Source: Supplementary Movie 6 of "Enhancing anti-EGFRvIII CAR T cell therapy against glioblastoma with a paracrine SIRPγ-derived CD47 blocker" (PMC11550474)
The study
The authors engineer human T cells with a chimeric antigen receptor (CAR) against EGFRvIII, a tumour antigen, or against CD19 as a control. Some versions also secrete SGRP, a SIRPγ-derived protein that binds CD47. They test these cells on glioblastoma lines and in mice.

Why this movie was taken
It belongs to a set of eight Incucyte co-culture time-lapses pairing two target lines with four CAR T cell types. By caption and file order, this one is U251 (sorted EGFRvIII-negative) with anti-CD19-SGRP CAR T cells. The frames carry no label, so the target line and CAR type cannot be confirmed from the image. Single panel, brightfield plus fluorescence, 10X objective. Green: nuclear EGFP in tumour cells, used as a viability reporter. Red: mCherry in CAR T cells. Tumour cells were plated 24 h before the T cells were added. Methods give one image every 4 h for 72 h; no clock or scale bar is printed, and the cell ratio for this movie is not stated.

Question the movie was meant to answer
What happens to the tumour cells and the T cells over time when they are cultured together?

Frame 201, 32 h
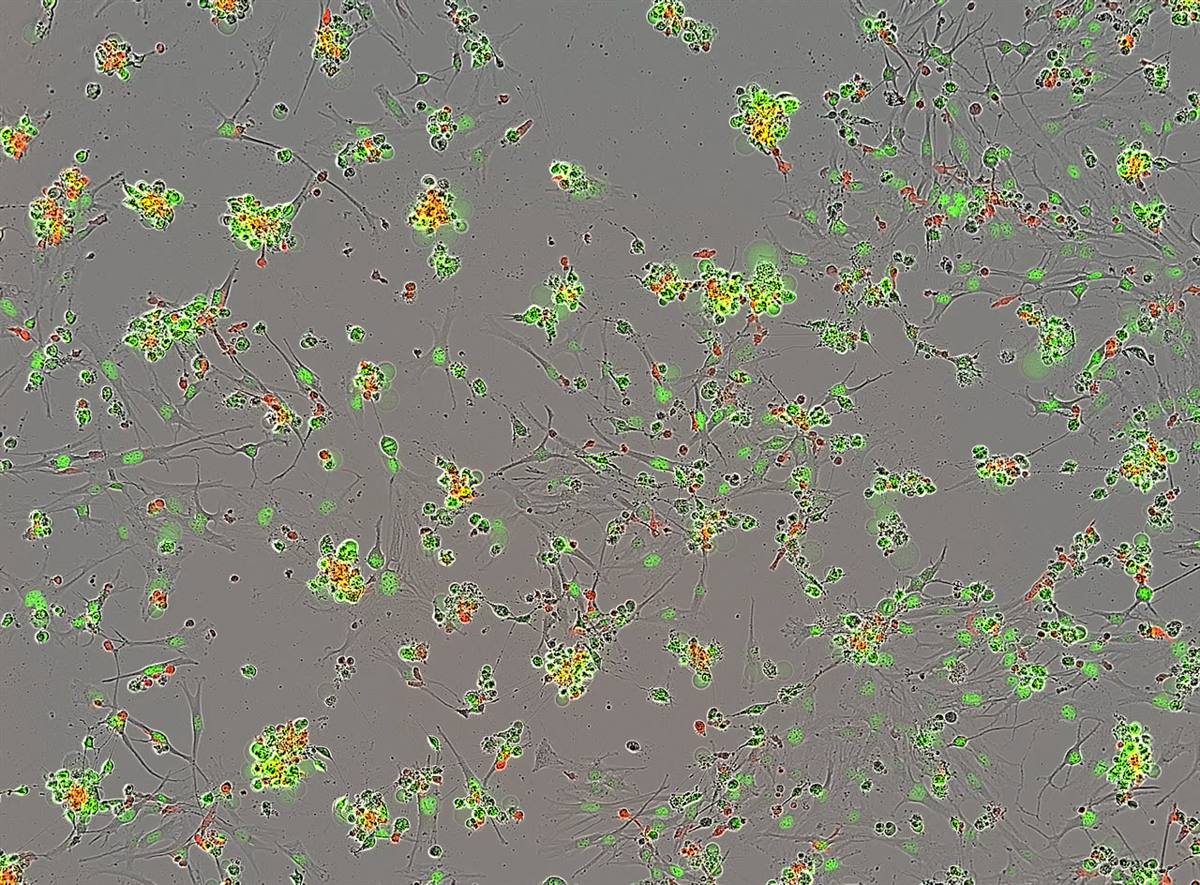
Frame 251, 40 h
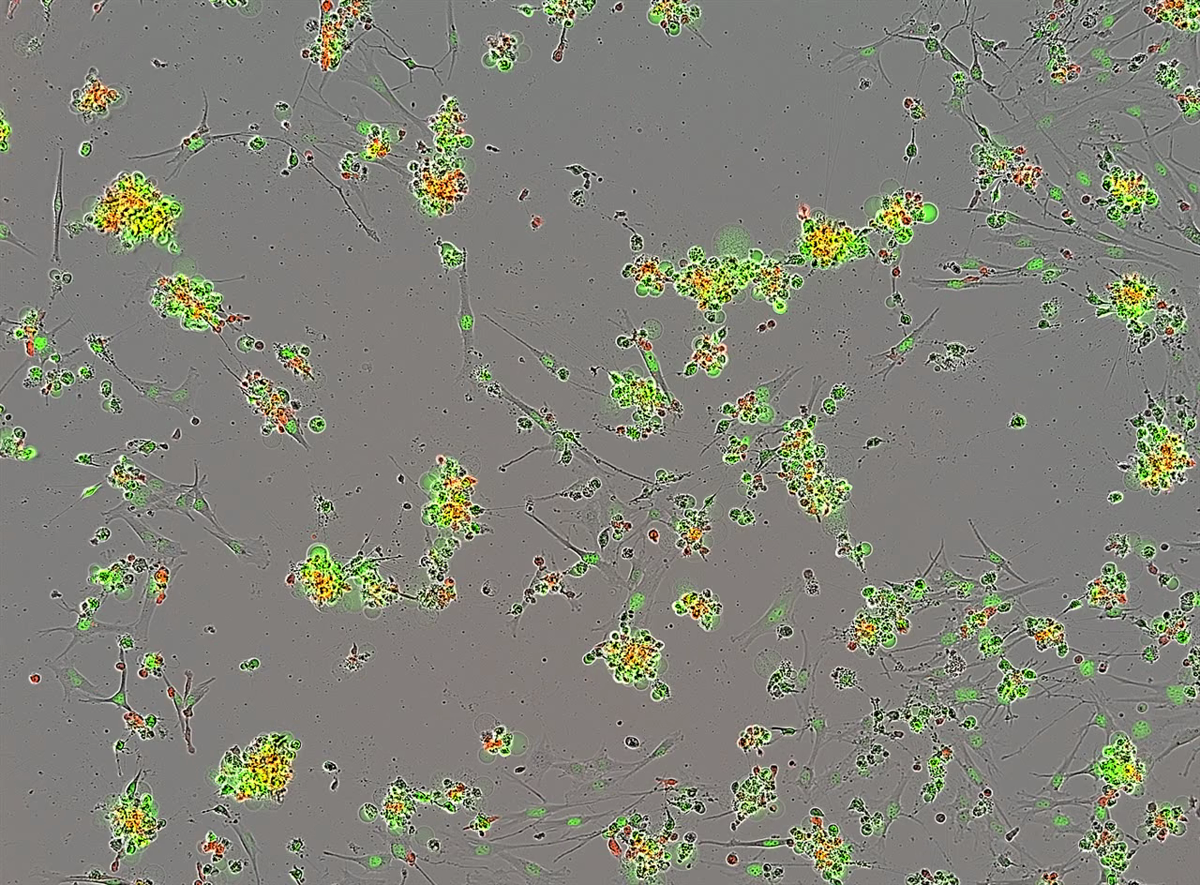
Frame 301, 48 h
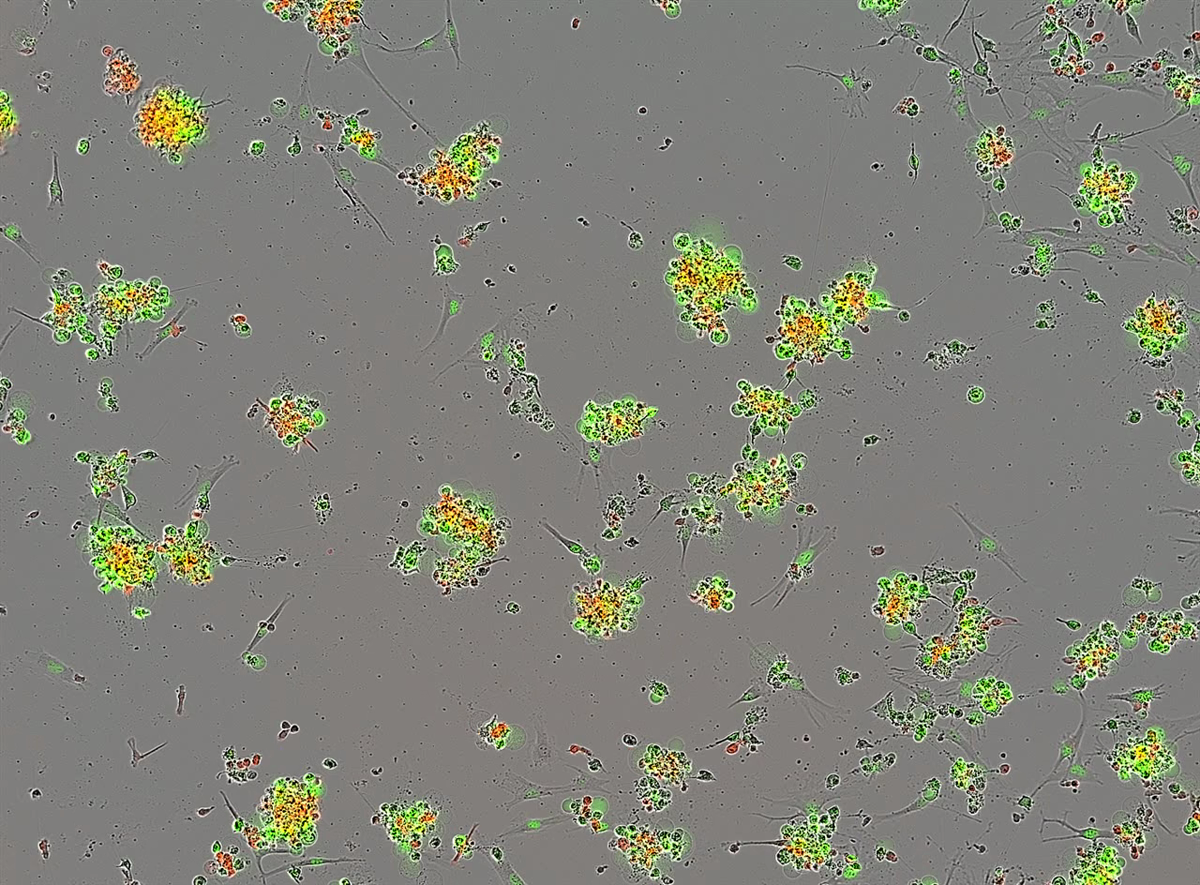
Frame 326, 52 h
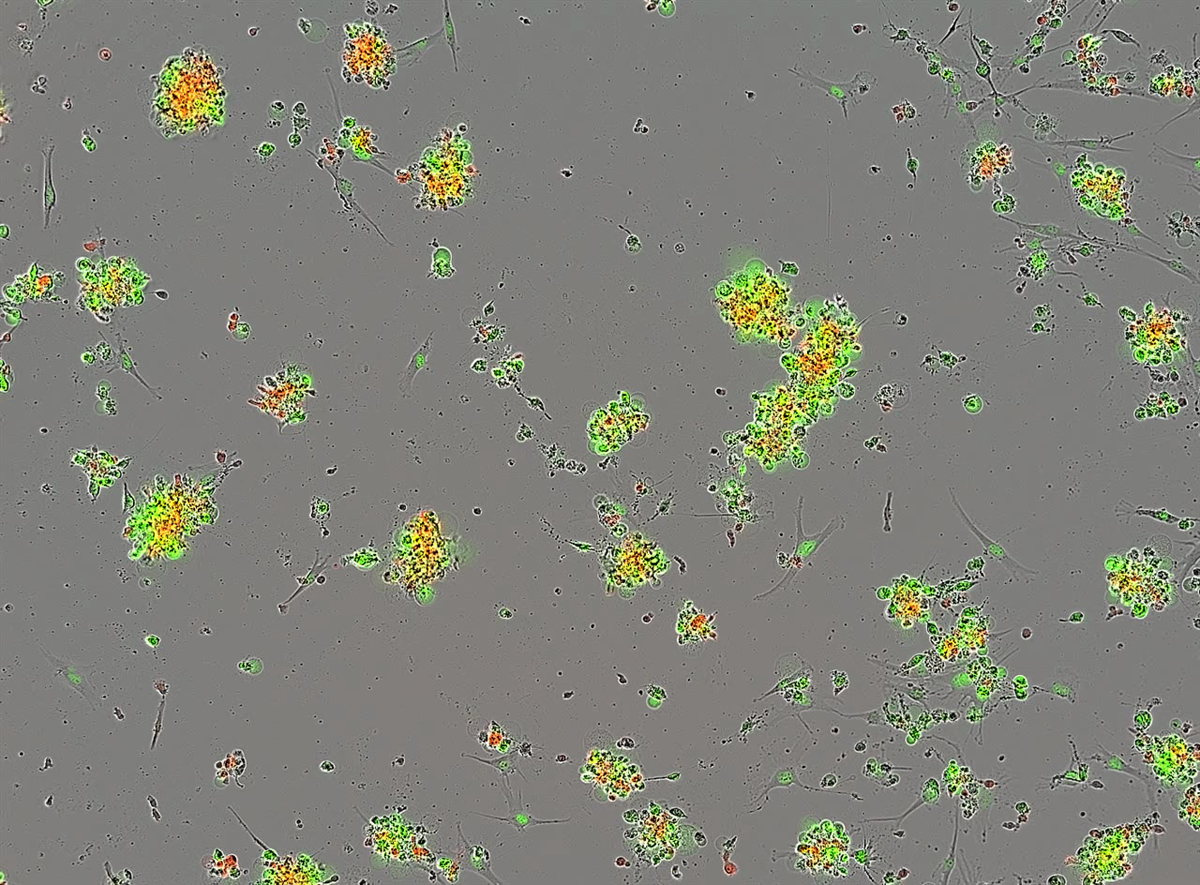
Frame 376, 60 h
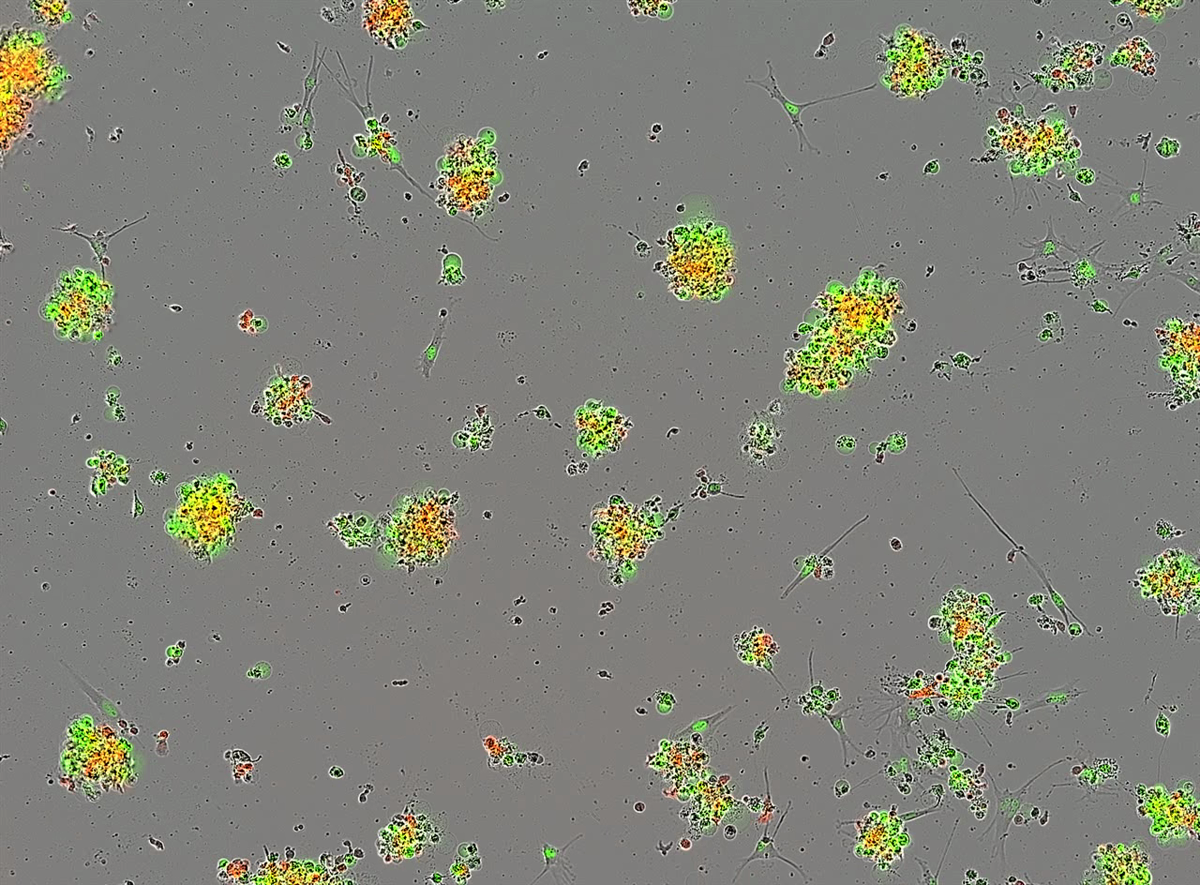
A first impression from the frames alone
A dying cell keeps an EGFP-filled balloon for roughly a day or more without emptying. Seen: a granular EGFP-positive cell at about 32-40 h becomes a rounded body with a smooth balloon that is clearly filled by 45-52 h, and it stays at the same spot, still EGFP-positive, to 72 h. Known: rupture of the plasma membrane normally releases freely soluble proteins quickly, and EGFP is small enough to leak. Inference: this cell swells and loses nuclear confinement of EGFP yet its outer membrane stays sealed, or the EGFP is trapped or cross-linked. That is swelling and rupture uncoupled, which differs from the pale balloons beside clumps. It also shows directly how far the viability reporter can outlast function.

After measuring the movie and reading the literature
A few killed tumour cells stay green all day
In a culture being destroyed by engineered T cells, one followed tumour-cell corpse and a few others grow a smooth bubble filled with green protein and do not empty for about a day, while a pale bubble in a sister movie empties within four hours.

What could not be tested comes first: there is no membrane-impermeant dye, FRAP, caspase reporter or genetic perturbation, so sealing, death route and mechanism are not shown. An attempt to count the fate of all balloons also failed, missing the very cells in question, so the frequency is unknown.

The observation itself holds for the named cell, 1 of 1. A granular green body without a dome at 36 h has one at 40 h and in all nine images to 72 h, sampled every 4 h. From 44 h it moves with the drifting background and keeps the same attached debris, so different bodies did not replace one another. Its link to 32 h is not secure.

Six of the 16 displayed long tracks in this movie are domed corpses followed 28-40 h, though these were selected for persistence. In three of them, A, B and C, green roughly doubles from 44 to 72 h in display units; one of the six barely changes and one falls slightly before disappearing. Too few live cells remain to calibrate. The safe statement for A, B and C is no measurable loss, not synthesis.

Loss would be visible. In Movie 3 a pale balloon falls from 14 to 4 units between two images and then persists as an empty outline for 16 h. Smooth balloons also become scarce after 32 h in both killing movies, so persistence is probably not the rule. In Movie 3 no large dome on display kept its green for 28 h: repetition there is partial.

The best reading, about 70%, is a dead swollen cell whose EGFP left nuclear confinement and fills a blister that still retains protein. Trapped EGFP remains possible. Separation of swelling from rupture is therefore only partly supported.

The label matters. Every sampled frame equals Movie 4, and Movie 7 equals Movie 5. Fig. 2b and Supplementary Fig. 2d show no killing for the captioned pair. The movie most likely shows on-target anti-EGFRvIII-SGRP killing; this is inference.

The paper plots bulk green area and, in the passages searched, does not describe balloons. That apoptotic cells keep GFP is known (PMC6100089), as is ballooning without rupture when NINJ1 is lost or glycine is given (PMC9754625). What remains is a small descriptive case: a few T-cell-killed glioblastoma corpses that hold EGFP for about a day without such a block, and a modest caution for green-object killing assays.

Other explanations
1. EGFP trapped, bound or cross-linked: about 18%. For: no FRAP or dye. Against: the dome is smooth and evenly green (SD 11-18 on 62-122), unlike the granular body, and looks fluid-filled. 
2. Still alive and making EGFP: about 8%. For: green rises about 2-fold in A, B and C from 44 to 72 h; not explained by a proven display gain, since two other corpses do not rise. Against: fixed granular outline and attached debris for 28 h. Background subtraction, focus, pH or concentration could contribute; none is tested. 
3. Replacement by different bodies: under 2% from 44 h; about 15% for the link to 32 h. 
4. Phase halo or overlay artefact: under 2%; green excess is in the dome itself. 
5. Gasdermin E, low NINJ1 or a glycine-like effect: cannot tell from this movie.

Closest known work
Nearest: PMC6100089 (opened, passages). GFP intensity did not differ significantly between live and apoptotic A549 cells, and loss of GFP is put down to leakage through a perforated membrane; a multiparametric viability assay is advised. Same: dead cells with intact membranes keep GFP, so GFP alone misreads viability. Differs: toxins, plate and flow assays, no single balloon followed for a day. 
PMC9754625 (opened, passages): pyroptotic macrophages with glycine or NINJ1 loss keep a ballooned shape with LDH release suppressed; under glycine they have nevertheless lost mitochondrial potential and ATP. Same: swelling apart from rupture. Differs: macrophages, rupture blocked on purpose. 
PMC12401683 (opened, passages): NINJ1 governs rupture of apoptotic bodies, which last about 3-6 h in culture. Differs: vesicles, shorter. 
PMC5216131 (not opened; abstract opening): GSDME/DFNA5 drives secondary necrosis. 
PMC12182582 (opened but no keyword match; abstract opening): GSDME pyroptosis strong in mouse glioblastoma lines, weaker opening cut off there for others; not a test of this finding. 
Left as new: only the descriptive case, a few T-cell-killed glioblastoma corpses holding EGFP in a balloon for 28-32 h without a deliberate block.

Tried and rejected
Fixed-position tracking rejected because of field drift; stabilised instead. Persistent-pixel search gave mostly clusters. Automated fate census from 44 h failed: missed A and B and lost nearly everything in moving clumps, so no persistence fraction is claimed; its one useful yield is the balloon that emptied. Live-nucleus brightness reference failed for want of cells. New EGFP synthesis not claimed: units uncalibrated, corpses disagree. Movies 4 and 7 rejected as replicates because they duplicate Movies 6 and 5. Use of this file as a CD19-CAR control rejected.

